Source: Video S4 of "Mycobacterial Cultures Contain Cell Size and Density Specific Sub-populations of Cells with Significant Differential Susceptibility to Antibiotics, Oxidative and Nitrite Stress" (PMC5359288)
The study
The authors take actively growing (mid-log phase) cultures of mycobacteria, in which cells differ in length, and test how cells of different size respond to antibiotics, hydrogen peroxide and nitrite, using plate counts and live imaging of single cells and their descendants.

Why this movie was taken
It follows one Mycobacterium smegmatis mc2 155 cell and its progeny on an agarose pad with Middlebrook 7H9 medium at 37°C. H2O2 (0.8 mM) is given from 00:50 to 01:50, then replaced with plain medium and the cells watched for about 8 h more. Single panel, DIC (transmitted light), no fluorescent marker. Coloured dots were added by the authors to identify individual cells; they do not report any molecule. The starting cell is blue, and daughters get new colours. The square at lower left shows the current condition: green for 7H9 medium, red for H2O2. Clock in h:min, 00:00 to 09:46. Scale bar 5 µm.

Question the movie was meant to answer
How do this cell and its descendants grow and divide around a temporary H2O2 exposure, and do sister cells behave alike or differently?

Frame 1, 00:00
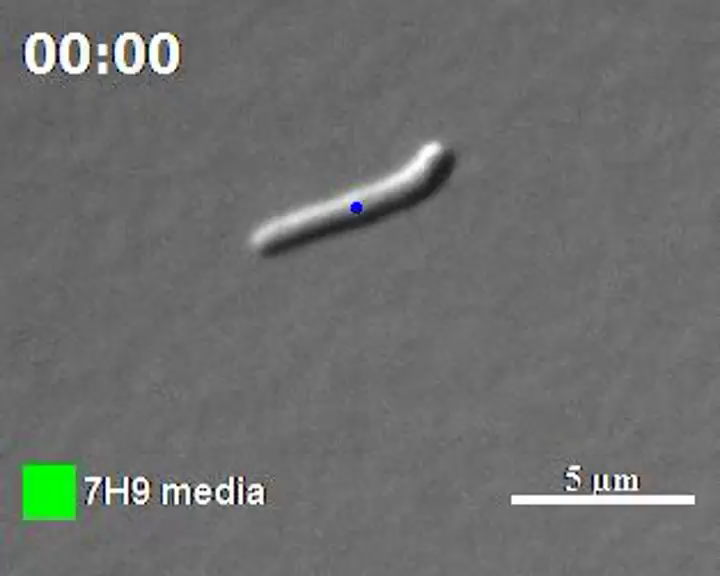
A single *Mycobacterium smegmatis* rod is sitting in growth medium before any oxidative challenge, and it is the founder of the lineage to come. Work in other studies shows that mycobacteria add new envelope (peptidoglycan, arabinogalactan and mycolic acids) near their poles, not along the side wall, with the old pole usually growing faster. A septum then forms near, but often not exactly at, midcell, so sisters can inherit different lengths and differently aged poles. A doubling normally takes about 3 h.

H2O2 will diffuse into the cell, where its reaction with iron generates hydroxyl radicals that damage DNA and iron-sulphur proteins. Catalase-peroxidase KatG and other peroxidases remove it, while DNA repair can hold up division. The experiment asks whether the lineage keeps growing through this dose, and whether sisters cope equally.

At present the cell is about 6 µm long, which is long enough to be well into its cycle, though its age is unknown. It has an intact, smooth outline with no constriction, but DIC could miss an internal septum. One end is bent, perhaps from uneven wall growth or an earlier snapping division; a single frame cannot show whether the cell is elongating.

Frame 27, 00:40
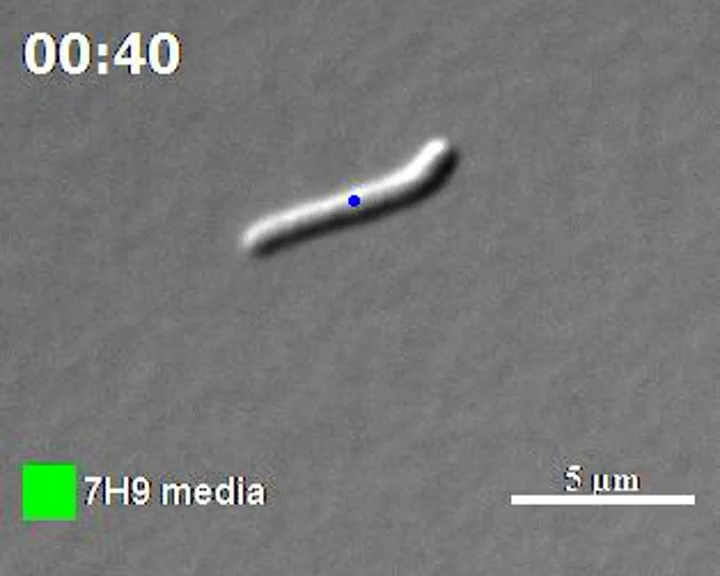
The cell is elongating slowly in plain medium, so it enters the peroxide exposure, due in ten minutes, alive and building envelope. Its length has gone from about 6 µm to roughly 6.3 µm, a small gain close to the measurement limit, but the tips have moved apart, which drift of the whole cell could not produce. The straight end accounts for most of the outward movement, as expected if that pole is the faster-growing one, though slight shifts of the cell make this tentative. Width is steady, consistent with new wall going in at the tips while the side wall stays inert, and the bend persists as a fixed feature of that older wall.

A 3 h doubling would predict nearer 1 µm of growth, so the cell may still be adjusting to the pad, or may simply be a slow individual. No constriction is visible, so the founder will probably meet H2O2 undivided.

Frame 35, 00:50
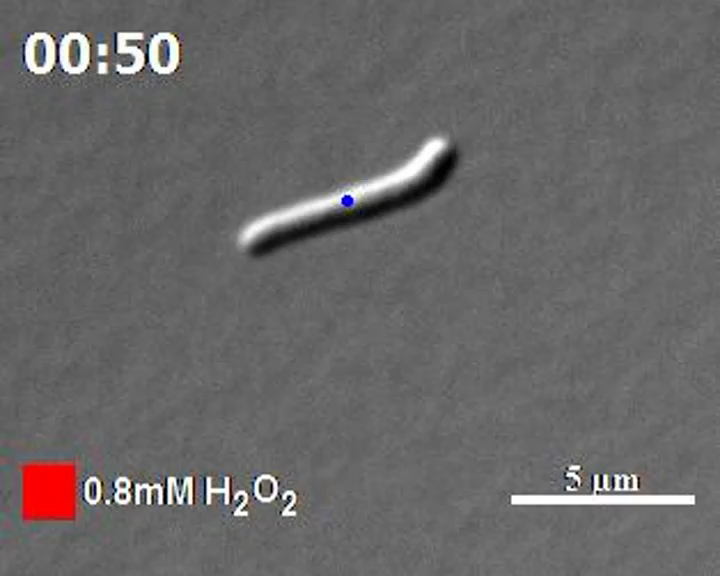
The founder meets H2O2 as a single, undivided cell, as expected, and this frame is effectively its state at the start of the dose, not yet a response to it. Its length increases by a little under 0.1 µm, with each tip advancing by only about 0.05 µm or less. That fits continued slow growth in the last minutes of plain medium, but it does not show which end grows faster, because the step is at the measurement limit and the slightly stronger cell contrast suggests a small focus change that could shift the apparent tips.

The outline is still smooth, with no constriction, shrinkage or loss of contrast that would suggest lysis. Peroxide must first diffuse through the pad, probably over minutes; it then crosses the envelope quickly. In other work on mycobacteria, oxidation of the repressor FurA releases *katG* expression, and DNA damage activates RecA-dependent repair. Neither is visible in DIC, so the first readable sign of stress would be slowed tip growth or delayed division.

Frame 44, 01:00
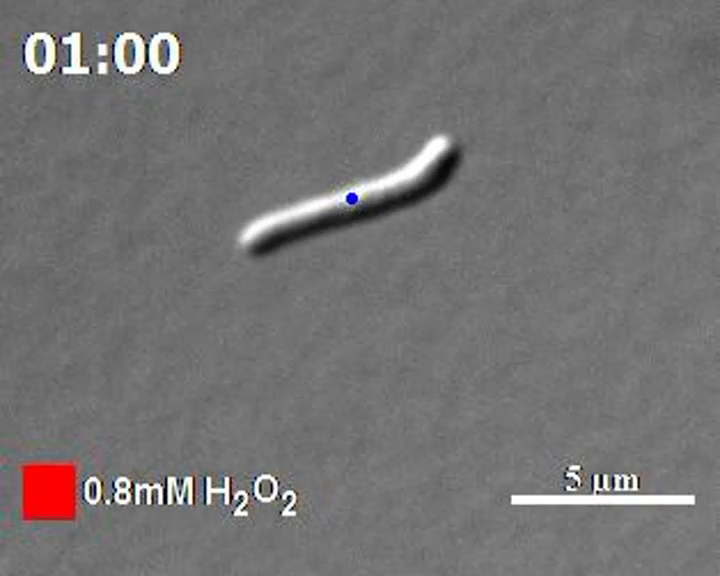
Ten minutes into H2O2, the founder is intact and has changed very little, so the dose has caused no rapid lysis or collapse. The bent end lies roughly 0.1 µm farther out while the straight end has hardly moved. If this is real growth, it about matches the cell's own slow pace before exposure (about 0.3 µm in 40 minutes), so neither arrest nor slowing can be claimed. The step is near the measurement limit, however, and a slight shift of the cell could contribute. Because the apparent advance is now at the other tip, my earlier suggestion that the straight end is the main growing pole is weakened.

Peroxide has probably reached the cytoplasm by now, where KatG and other peroxidases would be breaking it down while some DNA and iron-sulphur damage accumulates. Existing envelope would keep its shape even if synthesis were faltering, so an unchanged width and bend do not show that the cell is unharmed. No constriction has appeared.

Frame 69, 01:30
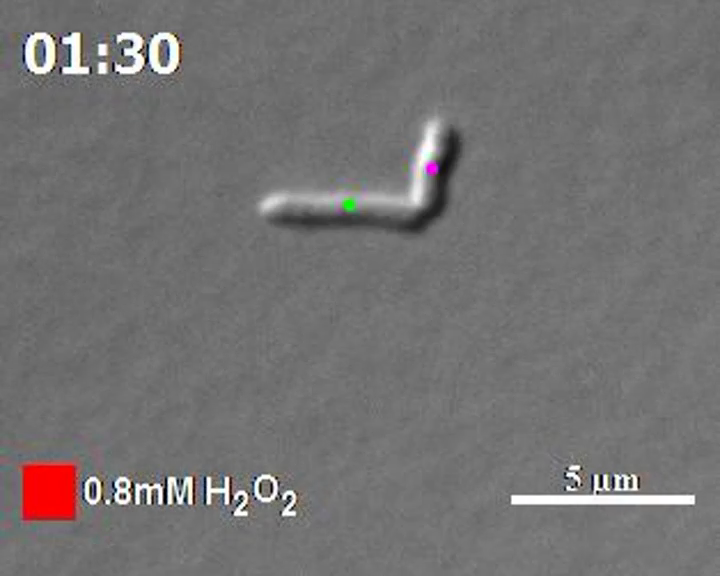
The founder has divided under H2O2 by V-snapping, the abrupt separation typical of mycobacteria. It kept elongating until then at its own slow pace of about 0.5 µm/h, reaching roughly 6.5 µm by 01:20, with the bent end accounting for most of the gain and no constriction appearing. The first half hour of peroxide therefore did not visibly slow envelope growth. By 01:30 two daughters meet at a sharp, roughly right-angled hinge. In other work, a septum forms inside an intact outer wall, then that shell, under mechanical stress and weakened by hydrolases such as RipA, tears on one side within about 10 ms in *M. smegmatis*, leaving a hinge on the other (PMC4999543).

The septum was probably built largely before or early in exposure, so my description of the founder as undivided probably holds only for its outer wall. This dose did not block the final separation, but says little about whether the cells can start another cycle.

Division was unequal: one daughter is about 4.3 µm, its sister about 2.5 µm. They will share the remaining exposure but differ in size and probably in polar inheritance. Both look intact; their weaker contrast probably reflects new orientation or focus, not lysis.

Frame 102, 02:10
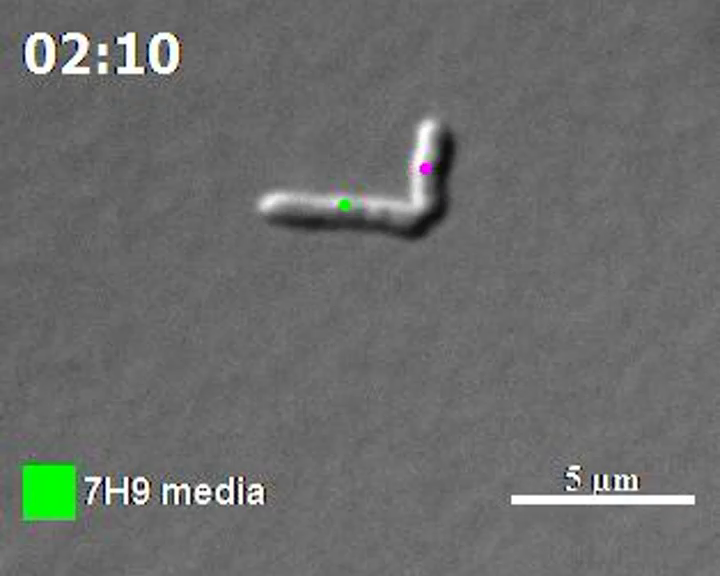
Both sisters came through the rest of the H2O2 exposure intact but have hardly grown, and about 10 to 20 minutes after the return to plain medium neither has visibly resumed. Their lengths stay near 4.3 and 2.5 µm, with a combined gain of about 0.05 µm in 40 minutes. At the founder's own slow pace the pair would have added about 0.3 µm, and a 3 h doubling would predict roughly 0.7 and 0.4 µm, so this is a real slowdown and not just a slow lineage.

Peroxide is probably part of the cause: cells repairing DNA and iron-sulphur enzymes may have less energy and precursor for envelope synthesis at the tips. However, the slowdown coincides with division, and in other work new mycobacterial poles grow slowly for hours after they form (PMC6978421), so this step alone cannot assign the pause to H2O2. Residual peroxide in the pad could also prolong it.

The sisters remain joined at their near-right-angled hinge, with no shrinkage or ghosting to suggest lysis. Their contrast recovers after fluctuating, supporting focus as the cause of the earlier dimming. Despite unequal size, they look alike so far; survival will be shown by regrowth.

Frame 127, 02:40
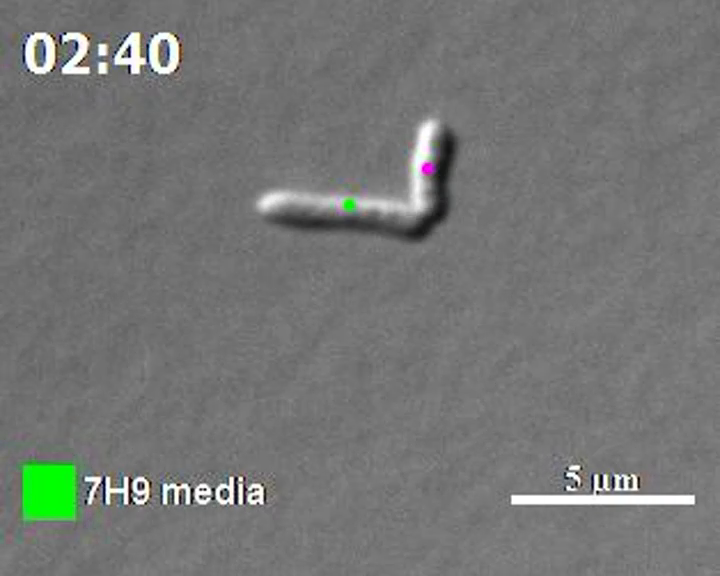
Both sisters remain in a growth pause about 50 minutes after the return to plain medium, with no clear sign yet of regrowth. Neither free tip has moved measurably, and the pair's combined length has risen by less than 0.1 µm. A 3 h doubling would have added roughly 0.5 and 0.3 µm.

Slow maturation of the new poles cannot be the full explanation: those poles lie at the hinge, whereas the free tips are older poles that, in other work, keep elongating fast after division (PMC6978421). In another movie of this study, with the same exposure, an undivided neighbouring cell lengthened about 0.4 µm in the first hour and then not at all from 01:00 to 02:40, so a pause of this timing does not need a recent division. A lasting effect of peroxide is therefore more likely, with the cells probably still repairing DNA and iron-sulphur enzymes and restoring redox balance before envelope synthesis resumes. Without an untreated control on the same pad, the attribution stays probable.

Intact outlines argue against lysis, but a dead mycobacterium can keep its shape, so viability remains open for both sisters, and no difference between them has emerged.

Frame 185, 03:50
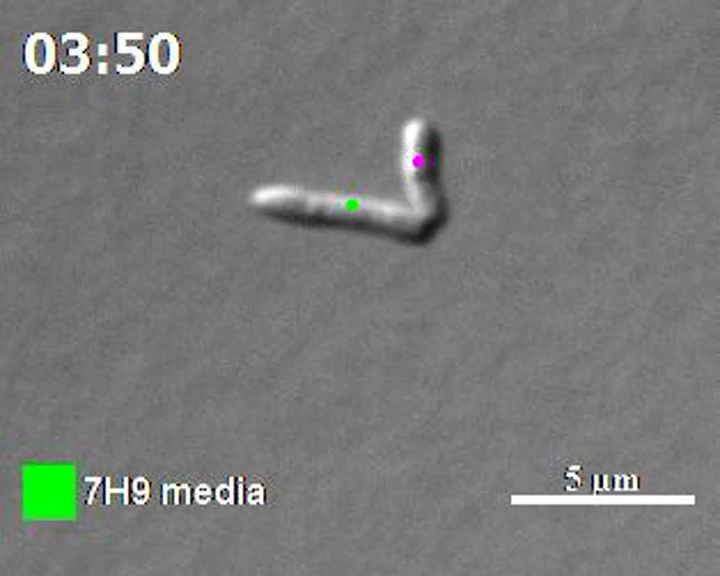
The sisters may be starting to leave their pause, but only very slowly. By 03:50 their combined length has risen by about 0.2 µm in 70 minutes, roughly 0.1 µm each and close to the measurement limit, while their hinge has folded from roughly 90° to about 70°, gradually at first and most clearly after 03:30. A 3 h doubling would have added about 1.3 and 0.8 µm, so two hours after peroxide removal growth is still far below normal.

The longer sister's free tip has moved outward by just over 0.1 µm, while the shared hinge has shifted about as far away from both free tips. New wall at the poles beside the hinge could push them apart on the torn side and close the V around the wall still joining them, but passive pivoting or relaxation of that wall could also contribute.

The lengthening and the folding together suggest that defence and repair are restoring some envelope synthesis in at least one sister, but do not yet prove that both are viable. The gains are too small to rank the sisters, and neither shows a constriction.

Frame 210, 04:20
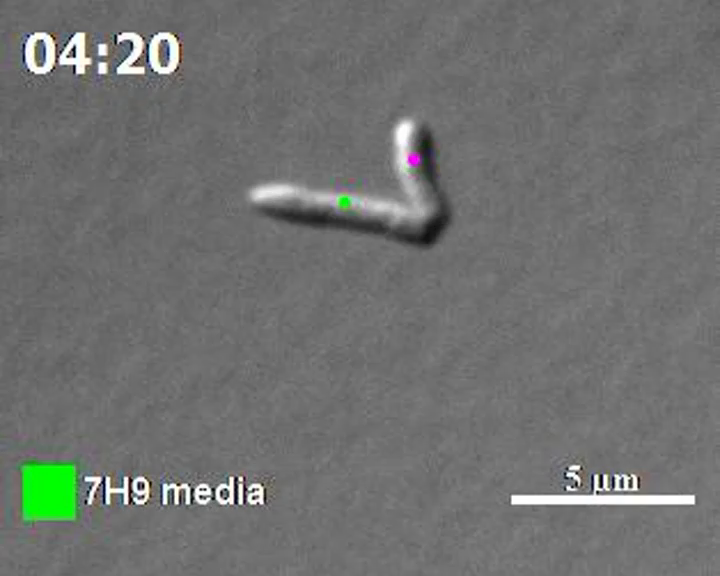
Both sisters continue their slow recovery, and the V between them keeps closing. Its angle narrows from about 70° to roughly 60° in small successive steps, with the shorter sister's free tip swinging about 0.25 µm toward its sibling. This is not a second snapping event, which would be abrupt.

The hinge has shifted outward by around 0.1 µm while the longer sister's free tip has held its place or edged outward. That slightly favours new wall at the young poles flanking the hinge over pivoting alone, which would not lengthen the cells, though relaxation of the connecting wall could still contribute.

Each sister has gained only about 0.1 µm, near the measurement limit, against roughly 0.6 and 0.3 µm expected for a 3 h doubling. Envelope synthesis therefore remains slow 2.5 h after peroxide removal, probably because repair or metabolic recovery is incomplete. Neither sister shows a constriction or a clear growth advantage.

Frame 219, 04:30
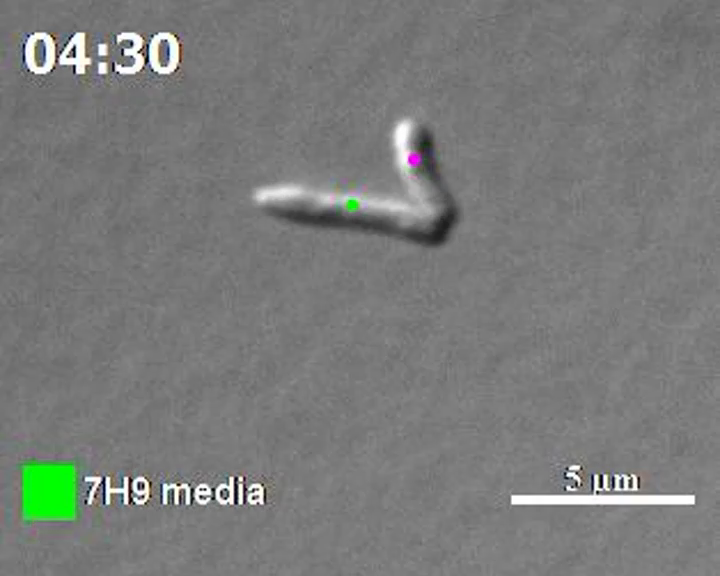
The sisters' V closes a little more, by about 5°, but this time mainly because the longer sister slides, with little clear elongation. Its free tip moves about 0.1 µm toward the hinge and the hinge shifts about 0.2 µm the same way, leaving a net gain of 0.1 µm at most. The shorter sister's free tip stays almost in place, so uniform drift of the field is an unlikely explanation; that cell tilts as its hinge end is carried along.

The wall still joining the sisters probably acts as a flexible link, passing small forces from slow growth, wall relaxation or the pad between them. This weakens the earlier preference for new wall at the hinge poles over pivoting, since hinge movement alone does not show where envelope was added.

Both sisters keep intact outlines, and neither has a constriction. Their recovery remains slow, without a clear difference between them.

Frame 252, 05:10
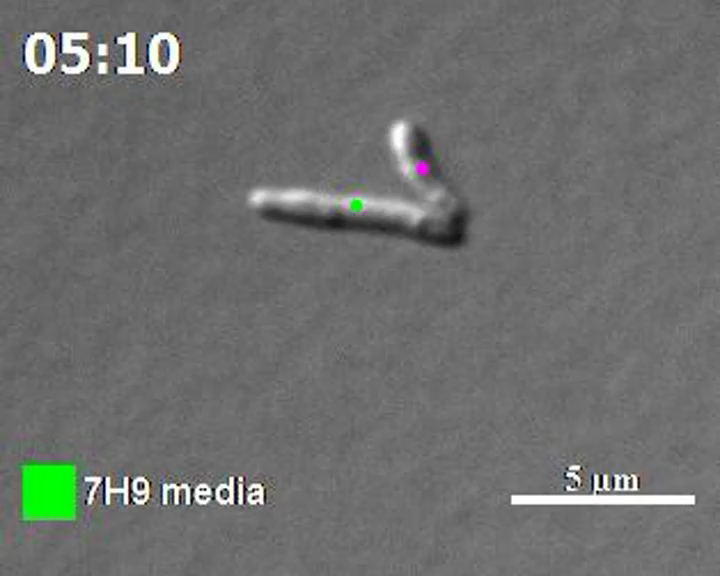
The longer sister is now elongating measurably, so its recovery is moving beyond the small gains seen so far. Its free tip has advanced by about 0.15 µm and its hinge end by about 0.25 µm in the opposite direction, a gain of roughly 0.4 µm that sliding alone cannot explain. That is about half what a 3 h doubling would give, suggesting that envelope synthesis is recovering but not fully restored more than three hours after peroxide removal.

The shorter sister gains perhaps 0.2 µm, again about half its expected growth. Relative to their lengths, the sisters therefore still look alike.

The V closes gradually by another 10° or so, and the two young poles become more distinct beside the hinge. Their outward displacement revives the case for new wall there, with pivoting alongside it, although sharper focus could accentuate the junction. Neither sister has a convincing constriction.

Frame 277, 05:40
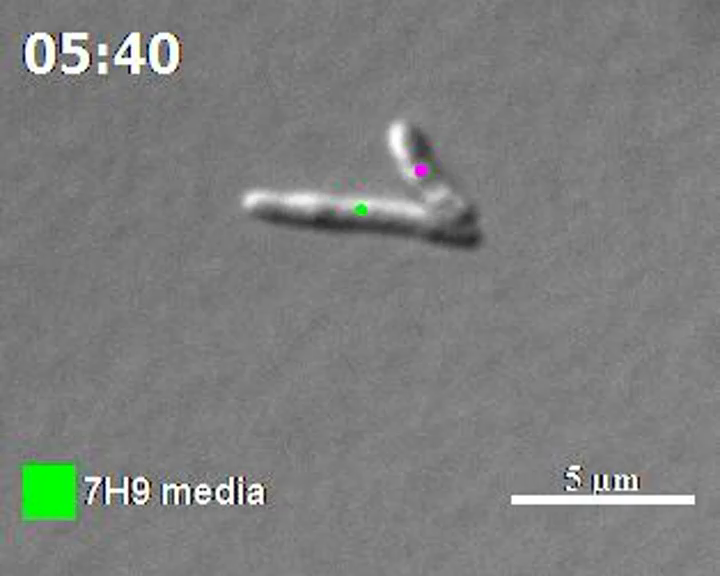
The longer sister has sped up to near-normal growth almost four hours after peroxide removal, so its envelope synthesis now seems largely restored. It gains roughly 0.5 to 0.6 µm in 30 minutes, against about 0.6 to 0.7 µm expected for a 3 h doubling. Its free tip advances by less than 0.2 µm, but its young pole pushes out by about 0.4 µm and now projects past its sister's, with a cleft between them that becomes clear by 05:30.

This strengthens the case for new wall at the young pole, because pivoting alone would not lengthen the cell. Some sliding of the whole cell could still exaggerate that pole's share, so this does not show that the young pole outgrows the old one.

The shorter sister gains perhaps 0.2 to 0.3 µm, mostly toward the hinge, and the V narrows slightly. Overlap at the junction makes its length less certain, so a difference in recovery is not established. Shading near its hinge end probably reflects a bend or overlap; neither cell has a convincing constriction.

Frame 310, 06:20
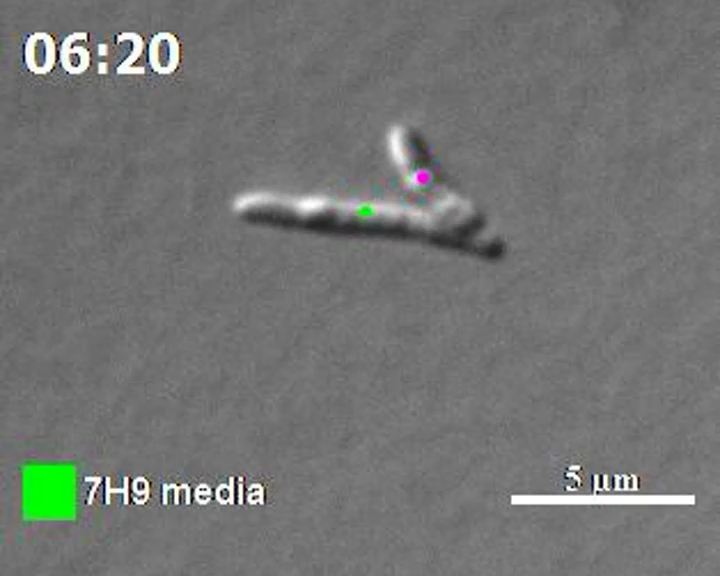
The longer sister keeps growing at close to a normal rate, confirming the recovery seen by 05:40. It gains about 0.9 µm, against roughly 1.1 µm for a 3 h doubling. Its free tip advances about 0.3 µm while its young pole pushes out by twice that, steadily, as a narrow end well past its sister's. This supports new wall at both poles, perhaps more at the young one, though sliding could still inflate that share.

The shorter sister gains only about 0.2 µm, against 0.5 to 0.6 µm expected, so a difference in recovery is emerging; overlap at the hinge keeps it tentative. The V has stopped narrowing, so the young poles are now growing past each other with little further folding.

At about 7.5 µm, the longer sister exceeds the founder's length at division without separating. Lingering DNA damage may be delaying its division, although variable division length is an alternative. Uneven shading along both cells could reflect surface undulation or early septation, but neither shows a convincing constriction.

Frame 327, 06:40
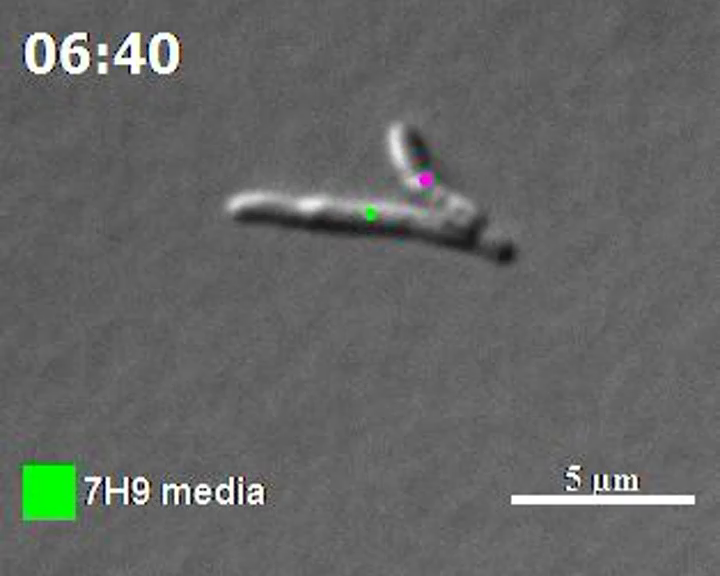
The longer sister is still elongating at close to a normal rate, and both of its poles now appear to be adding wall. It gains about 0.5 µm in 20 minutes, reaching roughly 8 µm, against about 0.6 µm for a 3 h doubling. A bright patch partway along the cell stays almost in place while the free tip moves about 0.2 µm away from it. If that patch is a fixed wall feature, growth lies between it and the tip, as polar synthesis predicts. The young pole advances about 0.3 µm the other way, so sliding now seems a smaller contribution than I allowed earlier.

The shorter sister gains at most about 0.1 µm, against roughly 0.25 µm expected, so its lag persists, but overlap still blurs its hinge end.

Neither sister has divided. The shading along the longer one has evened out, which weakens early septation as its cause, although focus may contribute. The notch near its young pole sits where the sister's end overlaps it, so it is not good evidence of a constriction.

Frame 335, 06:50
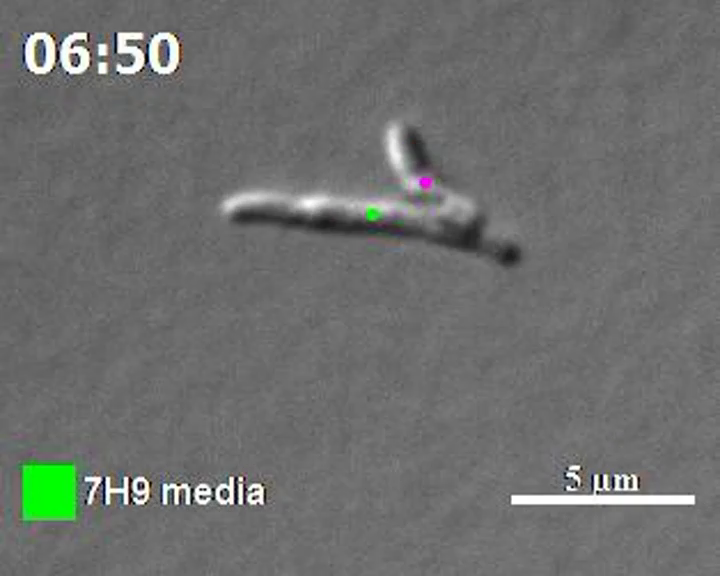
The longer sister keeps elongating from both ends at about the pace expected of an undamaged cell. It gains roughly 0.3 µm in ten minutes, split about equally between its free tip and its young pole, matching the 0.3 µm a 3 h doubling predicts for an 8 µm cell. The bright patch again holds its place while the free tip moves away from it, supporting new wall at that pole and an inert side wall between. The opposite movement of the young pole argues against simple sliding.

The shorter sister changes by less than 0.1 µm, but only about 0.1 µm was expected, so this step cannot test its lag.

Mild unevenness has returned to the longer sister's shading, so its earlier evening-out was weak evidence against septation. It probably reflects focus or wall undulation. With no clear constriction or snapping, the cell is still growing without visible division about five hours after peroxide removal.

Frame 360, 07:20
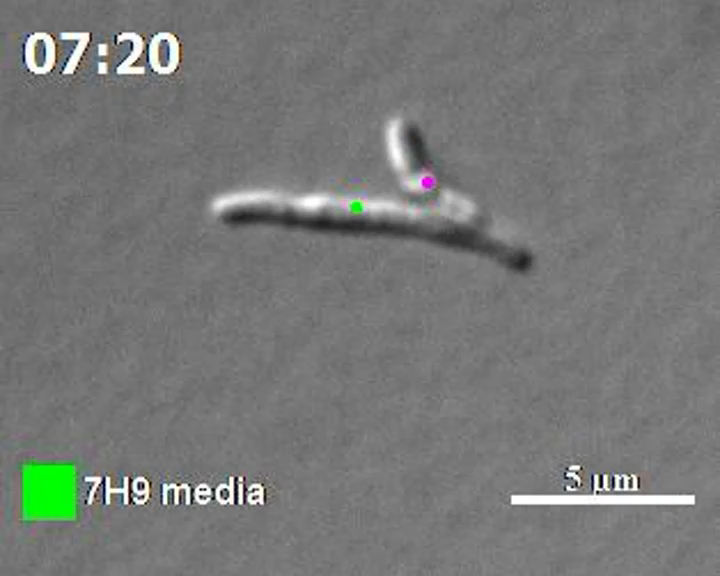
The longer sister keeps extending at both poles but still does not divide, reaching about 8.9 µm some 5.5 h after peroxide removal. It gains roughly 0.7 µm, against about 1 µm for a 3 h doubling, with similar advances at its free tip and young pole. The bright patch stays put again, so new wall is probably still confined to the ends. The shortfall may be measurement error or mild slowing, so recovery is best called near-normal.

A notch beside the patch sharpens at 07:11 and softens by 07:20, too transient to count as constriction. In other work, M. smegmatis tends to divide at troughs in its undulating surface, so this could be such a site, but focus could explain the change. The neck near the young pole now looks smoother, supporting overlap rather than septation there.

The shorter sister's free tip advances at most 0.1 µm and its hinge end shows no clear extension, against about 0.4 µm expected in all. Its lag is therefore better supported, although it stays intact.

